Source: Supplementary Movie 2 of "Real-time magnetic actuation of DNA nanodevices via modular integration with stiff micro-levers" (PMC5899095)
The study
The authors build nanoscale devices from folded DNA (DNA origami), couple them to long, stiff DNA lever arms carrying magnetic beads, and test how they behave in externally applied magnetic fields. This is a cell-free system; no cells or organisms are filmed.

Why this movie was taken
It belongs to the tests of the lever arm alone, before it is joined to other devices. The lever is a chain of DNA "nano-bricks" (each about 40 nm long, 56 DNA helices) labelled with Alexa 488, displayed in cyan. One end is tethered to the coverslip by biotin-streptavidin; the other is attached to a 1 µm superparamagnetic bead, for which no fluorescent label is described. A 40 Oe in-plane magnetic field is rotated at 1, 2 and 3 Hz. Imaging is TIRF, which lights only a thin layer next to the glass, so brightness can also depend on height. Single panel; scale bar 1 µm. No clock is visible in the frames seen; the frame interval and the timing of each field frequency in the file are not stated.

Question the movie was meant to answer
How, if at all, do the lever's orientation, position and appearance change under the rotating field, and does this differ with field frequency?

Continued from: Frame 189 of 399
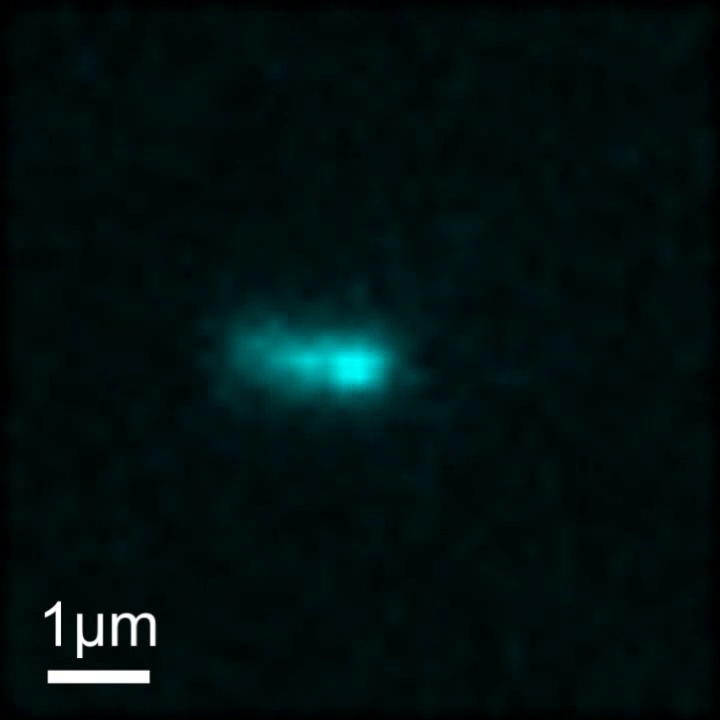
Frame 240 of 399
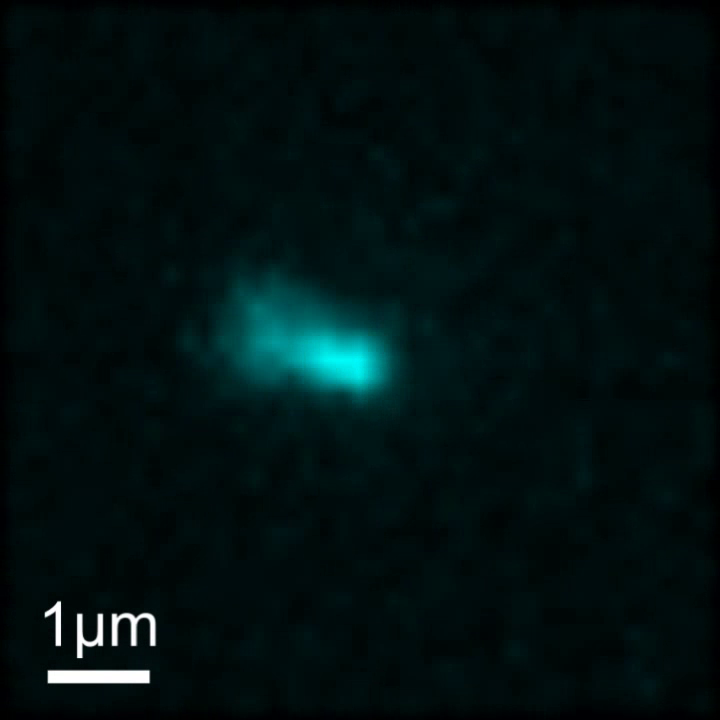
The bead still carries the lever around counterclockwise at the rate inferred for 2 Hz, and as evenly as before. Distinct images differ by 34 to 55°, about 44° on average, again three turns in 51 frames, or 17 per turn, for a running total near 10.1. It is too slow for the 12 frames per turn expected at 3 Hz. No step is near zero or reversed, so magnetic torque still outpaces drag and surface sticking at every position sampled.

The steps tend to be about a fifth larger in two arcs of the circle than elsewhere. A slightly non-circular field could do this, but the blurred fan makes the arm's direction uncertain by several degrees, so it may be measurement error. The outer brick chain stays a dim fan whose width varies from image to image. The tether holds its place and the inner chain stays straight.

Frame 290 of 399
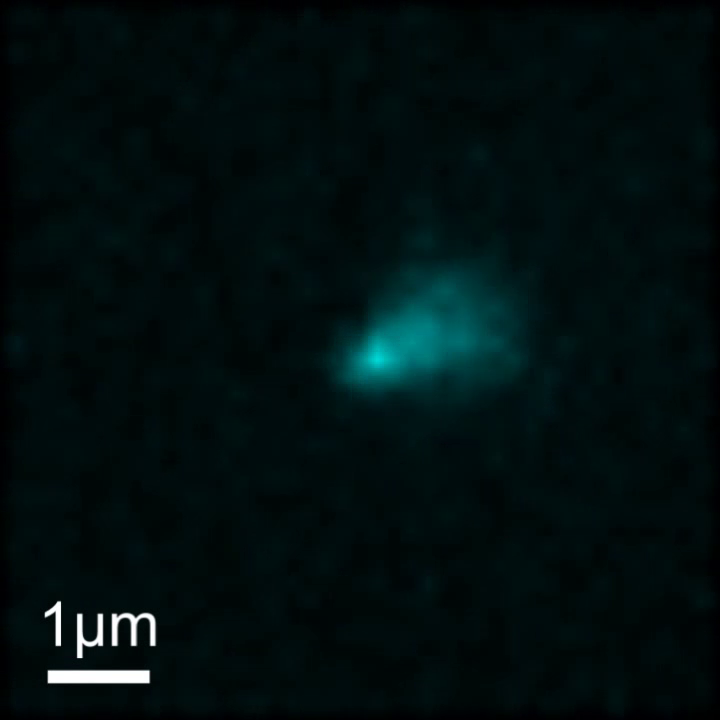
The drive steps up again, probably to 3 Hz, and the lever keeps pace. Up to frame 267 the arm turns about 44° per distinct image; from frame 268 it turns about 65°, still counterclockwise, or some 12 frames per turn. Between the two the arm jumps by about 120°, more than either rate allows, so a new recording probably begins here. Counting that jump as motion, the running total is near 13.7 turns. Drag on the bead should be about three times its starting value, so magnetic torque still suffices.

The outer brick chain now spreads into a faint fan, 50 to 60° wide. That matches sweeping for most of the interval between images at 3 Hz, and spreading the light thinly also makes the arm look shorter. Light from the whole arm, pivot included, falls by about 40% in one step, while the background hardly changes. Blur cannot remove light, and the tethered end cannot lift far, so bleaching between recordings or weaker illumination explains this better than lifting from the TIRF layer. The fitted pivot moves only about 0.05 µm, so the anchor holds.

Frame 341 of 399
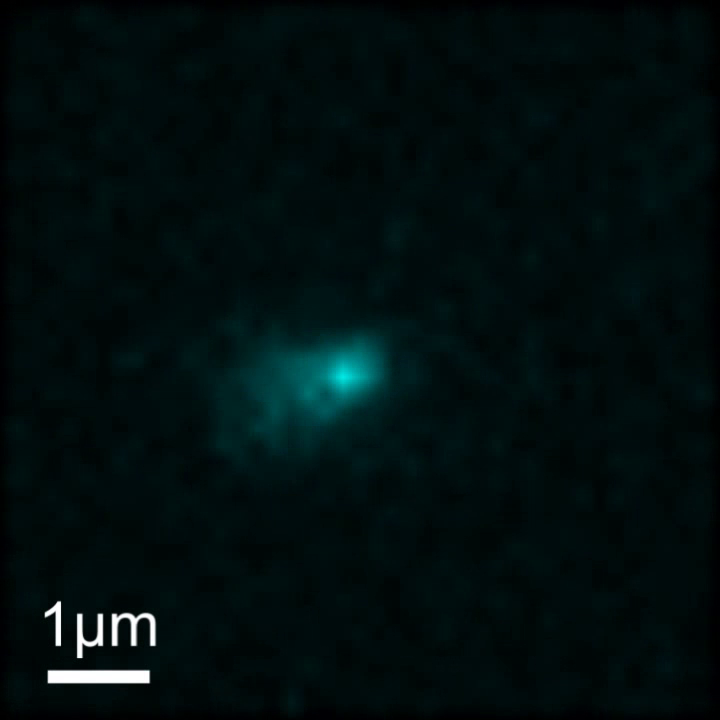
The bead stays locked to the fast drive and carries the lever round without slipping. Distinct images differ by 53 to 85°, about 67° on average and always counterclockwise if the arm takes the shorter path between them. That is 4.5 turns in 51 frames, or between 11 and 12 frames per turn, for a running total near 18.2. The steps are three times the original 22°, as 3 Hz against 1 Hz should give.

The outer brick chain agrees with this speed: it stays a faint fan, often 50 to 60° wide, whereas the arm at the slow rate was mostly narrow. A stalled arm would appear sharp and would barely advance, and no image shows that.

The fan splits into two faint prongs now and then but is whole again in the next images, so this is probably uneven motion during exposure rather than damaged DNA. The inner arm stays brighter than the tip and circles a steady pivot, so the anchor holds. Light from the arm does not fall further at this rate, so any bleaching behind the earlier drops probably happened between recordings.

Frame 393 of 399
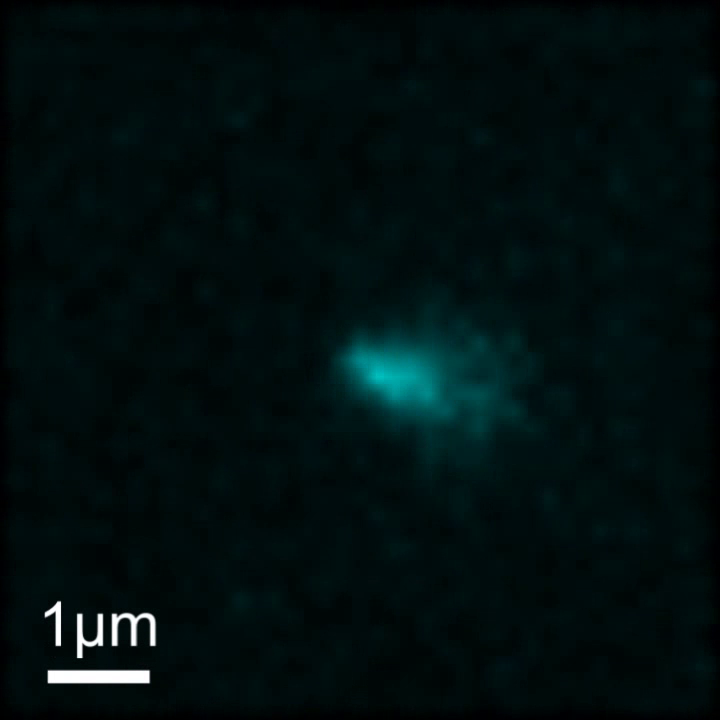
The bead stays locked to the fast drive to near the end of the movie, still swinging the lever counterclockwise about its tether. The arm gains 50 to 83° between distinct images, some 4.4 turns in 52 frames, for a running total near 22.6. That is about 12 frames per turn. Periods of about 35, 17 and 12 frames stand as 1 to 1/2 to 1/3, as 1, 2 and 3 Hz should if the recording interval is constant. No image shows the arm stopped or turning back, so magnetic torque exceeds drag at every speed seen; only stalls shorter than one image would be missed.

The outer brick chain is a dim fan toward all sides, so speed blur explains it better than one tilted or sticky direction. It is nevertheless somewhat brighter on one side of the circle, the same side as at the slow rate. The anchored end stays brightest and in place, with no visible detachment or lasting bend. Whether the anchor swivels or a soft linker twists remains unresolved.

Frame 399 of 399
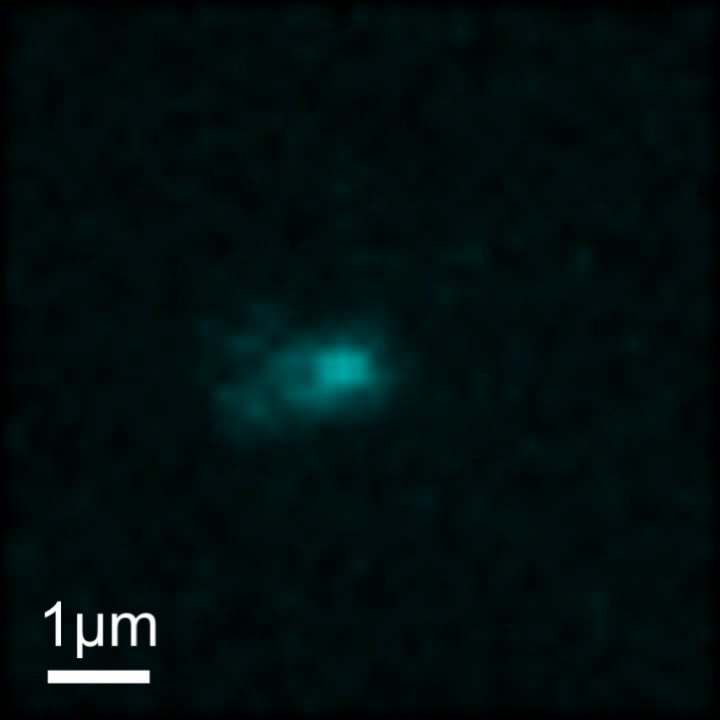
The bead is still swinging the lever counterclockwise about its tether as the movie ends. The arm turns by about 75°, 75° and 65° between distinct images, adding some 210° for a running total near 23 turns. The average of about 70° per step is close to the 67° expected at three times the starting rate, given how hard a fan's angle is to read. The drive therefore has not changed again, and the lever has not begun to slip.

The outer brick chain stays a faint fan, shortest and dimmest midway and loosely forked at the end, while the inner part remains compact. Sweeping during each exposure explains this best, although tip lifting may add to the dimming. The anchor holds, so magnetic torque still exceeds drag at the last and fastest drive.

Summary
The lever is a stiff chain of DNA bricks, about 1.9 µm long as displayed but probably 1.1 to 1.3 µm once blur is removed, held to the glass at one end and driven by a magnetic bead at the other. The rotating field probably turns the bead through its slight magnetic anisotropy, and the chain transmits that torque as a rod against water drag. Up to frame 130 the arm turned counterclockwise about 22° between distinct images (35 frames per turn), mostly narrow and straight. From frame 131 it turned about 44° (17 frames per turn), and from frame 268 about 67° (12 frames per turn). These steps stand as 1 to 2 to 3, as expected for 1, 2 and 3 Hz if the recording interval is constant. The outer arm became a dim fan about 45° wide at the second rate (frame 240) and a fainter one of 50 to 60° at the third (frame 399), as expected if it sweeps farther during each exposure. The total was about 23 turns, all counterclockwise. The anchor never visibly detached.

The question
The movie answers this largely. Orientation follows a rotating drive: every distinct image in all three stretches shows the same one-way turning about a nearly fixed end. No step shows a stall or reversal, unlike the rotor of Supplementary Movie 7, whose stalls are plain when measured the same way. Magnetic torque therefore exceeds drag at all three rates. Position changes little: the fitted pivot is steady within each stretch and shifts by less than 0.1 µm at each change of rate. Appearance differs with rate, from a bright rod (frames 1, 65, 101) to a broader, dimmer fan (frames 240, 399), partly through speed blur and partly because the whole arm is dimmer. The frequencies themselves are inferred, because there is no clock or field marker, and lag behind the field cannot be measured.

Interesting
1. The anchor tolerates about 23 turns without visible slowing. It may swivel at one or a few bonds, or a soft linker may wind up or give way under much larger drag torque. That it does not slow the bead is fairly sure; which mechanism is not. Switching the field off and looking for unwinding, or varying biotin number and linker type, would separate them.

2. Light from the whole arm, pivot included, falls by nearly half at each change of rate (frames 131 and 268) yet stays steady in between. Blur cannot remove light. The pivot shifts at the same moments, and the arm jumps about 120° at the second, so three separate recordings were probably joined, with bleaching or weaker illumination between them. Confidence in lifting out of the TIRF layer is low. Raw intensities, a return to 1 Hz, and matched epifluorescence would test it.

3. At the slow rate the outer arm dims by about a third in the same arcs on every turn, while its speed hardly varies with direction. The pattern is unclear at the second rate, but the same side is brighter again at the third. A tilted field or rotation plane, or uneven glass, fits better than local sticking, since the arm does not slow there. Reversing the rotation or rotating the sample would distinguish field from surface effects.

